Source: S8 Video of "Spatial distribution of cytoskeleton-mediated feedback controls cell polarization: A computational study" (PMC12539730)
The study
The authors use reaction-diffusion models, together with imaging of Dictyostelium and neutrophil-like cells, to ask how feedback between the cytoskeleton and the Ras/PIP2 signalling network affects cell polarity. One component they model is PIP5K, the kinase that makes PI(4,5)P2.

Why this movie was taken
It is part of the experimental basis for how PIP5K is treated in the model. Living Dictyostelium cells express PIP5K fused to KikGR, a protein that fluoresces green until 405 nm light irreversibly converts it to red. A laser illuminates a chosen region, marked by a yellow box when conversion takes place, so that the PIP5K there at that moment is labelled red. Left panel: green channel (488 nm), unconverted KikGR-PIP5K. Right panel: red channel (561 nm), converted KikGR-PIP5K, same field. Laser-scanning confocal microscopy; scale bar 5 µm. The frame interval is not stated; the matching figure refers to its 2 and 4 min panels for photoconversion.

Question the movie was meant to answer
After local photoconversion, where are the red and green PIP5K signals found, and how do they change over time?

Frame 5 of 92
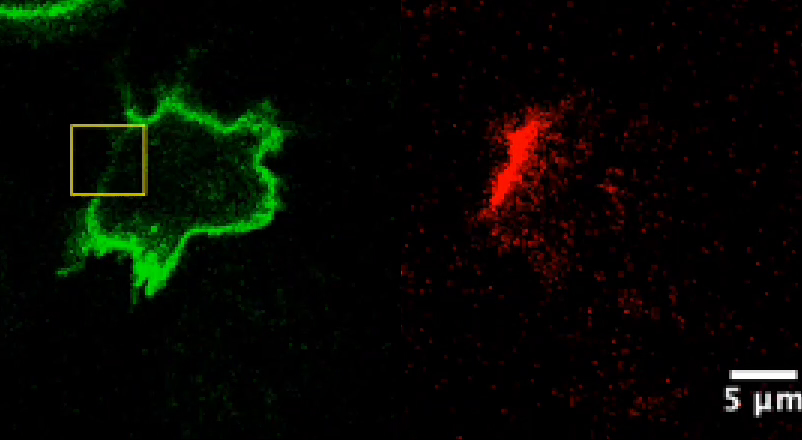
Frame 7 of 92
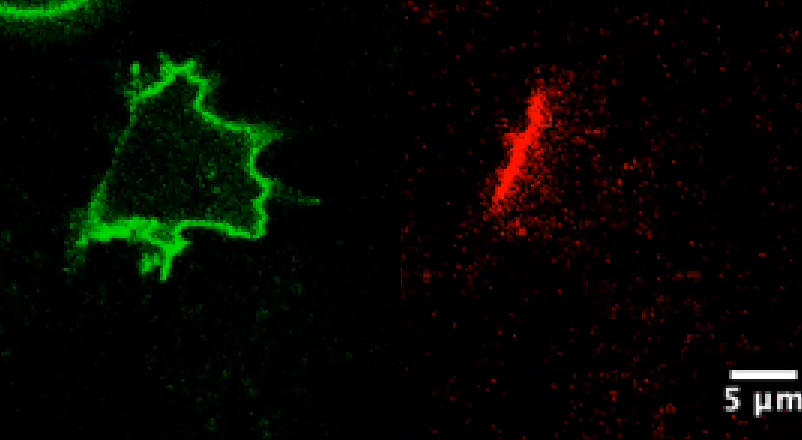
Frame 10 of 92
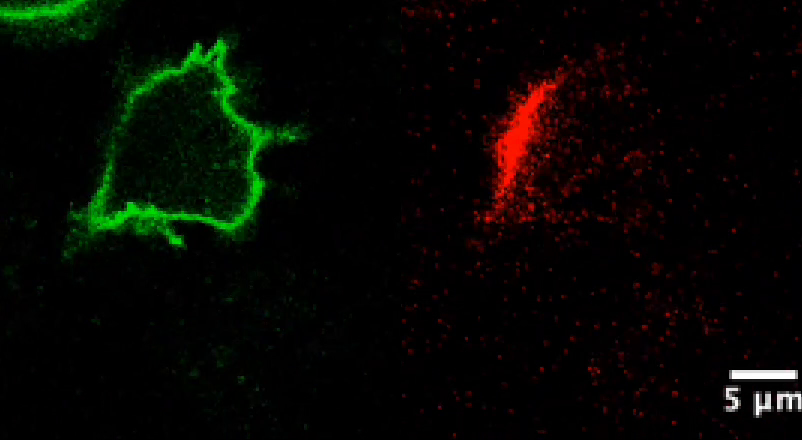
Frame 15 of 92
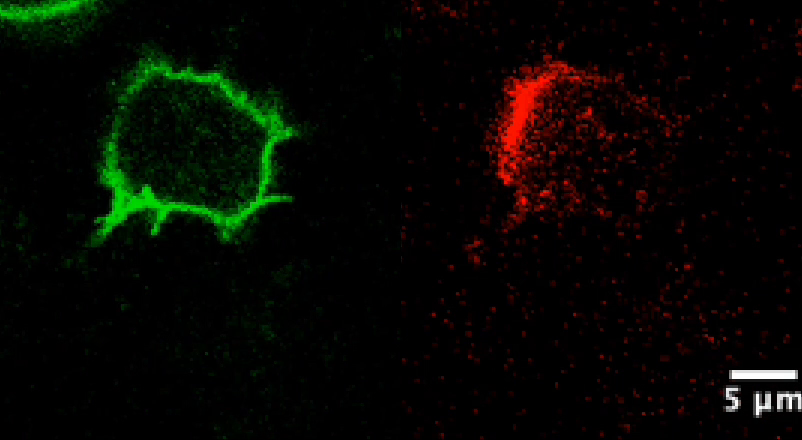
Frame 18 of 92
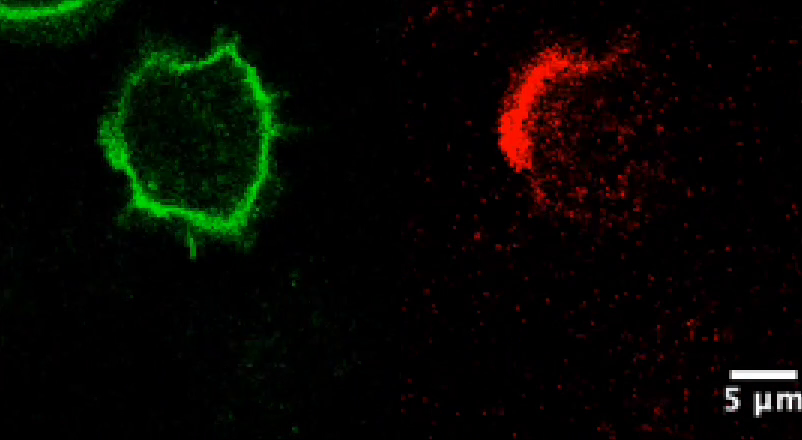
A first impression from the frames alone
The two PIP5K pools do not exchange symmetrically: unconverted kinase refills from the tail side while converted kinase moves mainly toward the shoulder. Seen: after conversion the unconverted rim returns first beside the tail, while the shoulder half of the flank stays dim (frames 7-10). The converted trail extends around the shoulder (10-18) but stops abruptly toward the tail until about frame 24. Simple diffusion on uniform membrane should exchange both pools at both ends. Inference: the marked patch may have been carried as a unit from tail toward the new lobe by membrane flow, local stretching or sliding over the cortex. Alternatively, the large unconverted reserve in the folded tail may refill the flank strongly and dilute converted kinase that enters it. The notes treat the two asymmetries separately; together they suggest directed transport on top of diffusion.

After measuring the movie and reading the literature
Marked kinase spreads one way along cell edge
In the one amoeba filmed, enzyme marked red on one stretch of the cell edge spread toward one end only while unmarked enzyme refilled from the tail end, and much of this shift, though not provably all, follows the cell's change of shape as its tail was pulled in, so the movie does not show that the enzyme was actively carried.

Limits first: this is one cell and one conversion, with no inert membrane anchor, drug treatment, front marker or z-stack, so the cause cannot be tested here. The paper's own figure of the experiment, S6 Fig, could not be opened.

What is seen. A stretch of rim between the folded tail and an upper shoulder was converted at frame 5. Unrolled kymographs show red spreading one way. By frames 17-20 the shoulder-side edge has advanced 8-9 um and the tail-side edge has moved about 2 um, in lab and cell-centred frames. Red past the tail edge stays at 0.11-0.18 of local signal; past the shoulder edge it rises from 0.14 to 0.51. Green refills the tail half first, reaching the rim median by frames 13-15 when the shoulder half is at 0.38, but only from frame 9: at frames 7-8 the shoulder half is slightly ahead. The observation is therefore confirmed with a corrected start.

Is it transport on top of diffusion? Diffusion alone fails in the lab frame (error 0.165 against 0.075 with drift). But the shift is brief, about 5 um by frame 18 and then none, and tail corner and shoulder slide 2-3 um the same way as the tail is pulled in. Splitting the movie helped. In frames 5-12 rigid registration of the outline removes the drift. In frames 21-50 there is no drift in any reference, and plain diffusion fits. In frames 13-20 the references disagree: 0.05 um per frame from the tail corner, 0.2 in the lab, 0.3 after registration. So shape change explains the early part, and a short flow or local stretch of membrane in frames 13-20 remains possible. Carriage of the kinase itself is not needed. Dilution by a tail reserve did not improve the fit, though folds outside the section are unmeasured.

A slow border beside the old tail is a weaker possibility than I first wrote. At frames 21-50 the tail edge is about 1.7 um wide and the shoulder edge 5.0 um, and none of 48 uniform-diffusion simulations gave both. Against it, those simulations omit stretching, later frames alone fit uniform diffusion, and the tail edge broadens and then re-sharpens, which a passive barrier would not do.

The nearest opened paper, PMC10689845, already shows lateral movement of converted membrane proteins and slower back-state diffusion in Dictyostelium; PMC3770602 found receptor patches staying put in the cell frame. What is left is a one-cell case of one-sided PIP5K spread. The source text read uses the movie only for slow diffusion.

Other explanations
1. Slower mobility or a barrier beside the old tail (about 15% as main cause, 25% as contributor). FOR: at frames 21-50 observed sigmas are 1.7 um tail, 5.0 um shoulder; in 48 simulated uniform-diffusion runs (12 at each of 4 D) no D gives both: D 0.03-0.05 gives tail 1.6-2.4 but shoulder 2.1-2.8, D 0.3 gives tail 2.8-4.4. Slower back-state diffusion is published. AGAINST: those simulations leave out stretching in frames 8-20, which could broaden the shoulder; frames 21-50 taken alone are fitted by uniform diffusion at D 0.1-0.2 um2/frame (rmse 0.045-0.054); the tail edge re-sharpens, which no passive barrier does; two mobilities without drift fit worse than drift (0.146 vs 0.075; 0.135 vs 0.083) and gain little with free slide (0.0733 vs 0.0749); shoulder-broader fraction 0.90 is barely above the null maximum 0.87. No front/back marker was imaged.
2. Large unconverted reserve in the folded tail (about 15%). FOR: tail brightest before conversion, green 1.56 beyond the edge. AGAINST: weighting by measured membrane signal does not help (0.0965 vs 0.0961 unweighted, tail frame; 0.165 vs 0.161, lab). Folds outside the section unmeasured.
3. Directed transport of PIP5K (under 5%): shift ends by about frame 20.
4. Optical section, sloped membrane or saturation (about 10%): red haze lies outside the rim, but narrow-band sampling keeps the asymmetry.

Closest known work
Nearest, opened in passages: PMC10689845. Dictyostelium KikGR photoconversion; PKBR1 and Gbeta-gamma stay on the membrane and move laterally to back regions, and PKBR1 diffuses more slowly in the back state. Same: method and lateral movement. Different: other proteins, waves on the lower surface. Left as new: only the one-sided spread of PIP5K beside a retracting tail, in 1 cell.
PMC3770602 (passages): photoactivated cAR1 patches in crawling Dictyostelium spread by diffusion and stay put in the cell frame, no surface flow. This speaks against steady flow; different: chemotaxing cells, receptor.
PMC5636814 (passages): bleached lipid zones stay fixed to the substrate, so move rearward in the cell; different: lipids, seconds scale.
PMC12849310 (abstract only): cortex flows, membrane components do not, in detached cells.
PMC3969243 (abstract only): PIP5 kinase PikI; the abstract opening shows no label tracking. The paper's ref. 59 (Deng et al.) was not found in searches 18, 26, 30.

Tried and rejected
Reservoir weighting: no better than none. Red scale 1.0 instead of 0.5: same model ranking in lab and tail frames. Constant drift through the movie: drift 0-0.05 um/frame at frames 21-50. Panel misregistration: 0.8 px. Dropped from the earlier draft: that the tail border needs a barrier, and that it relaxes exactly when protrusions form; separate-window fits and noisy late edge fits do not support either. D from sigma squared: too noisy. Contour slips at frames 13 and 23 handled by medians. Frame interval unknown, so rates are per frame.

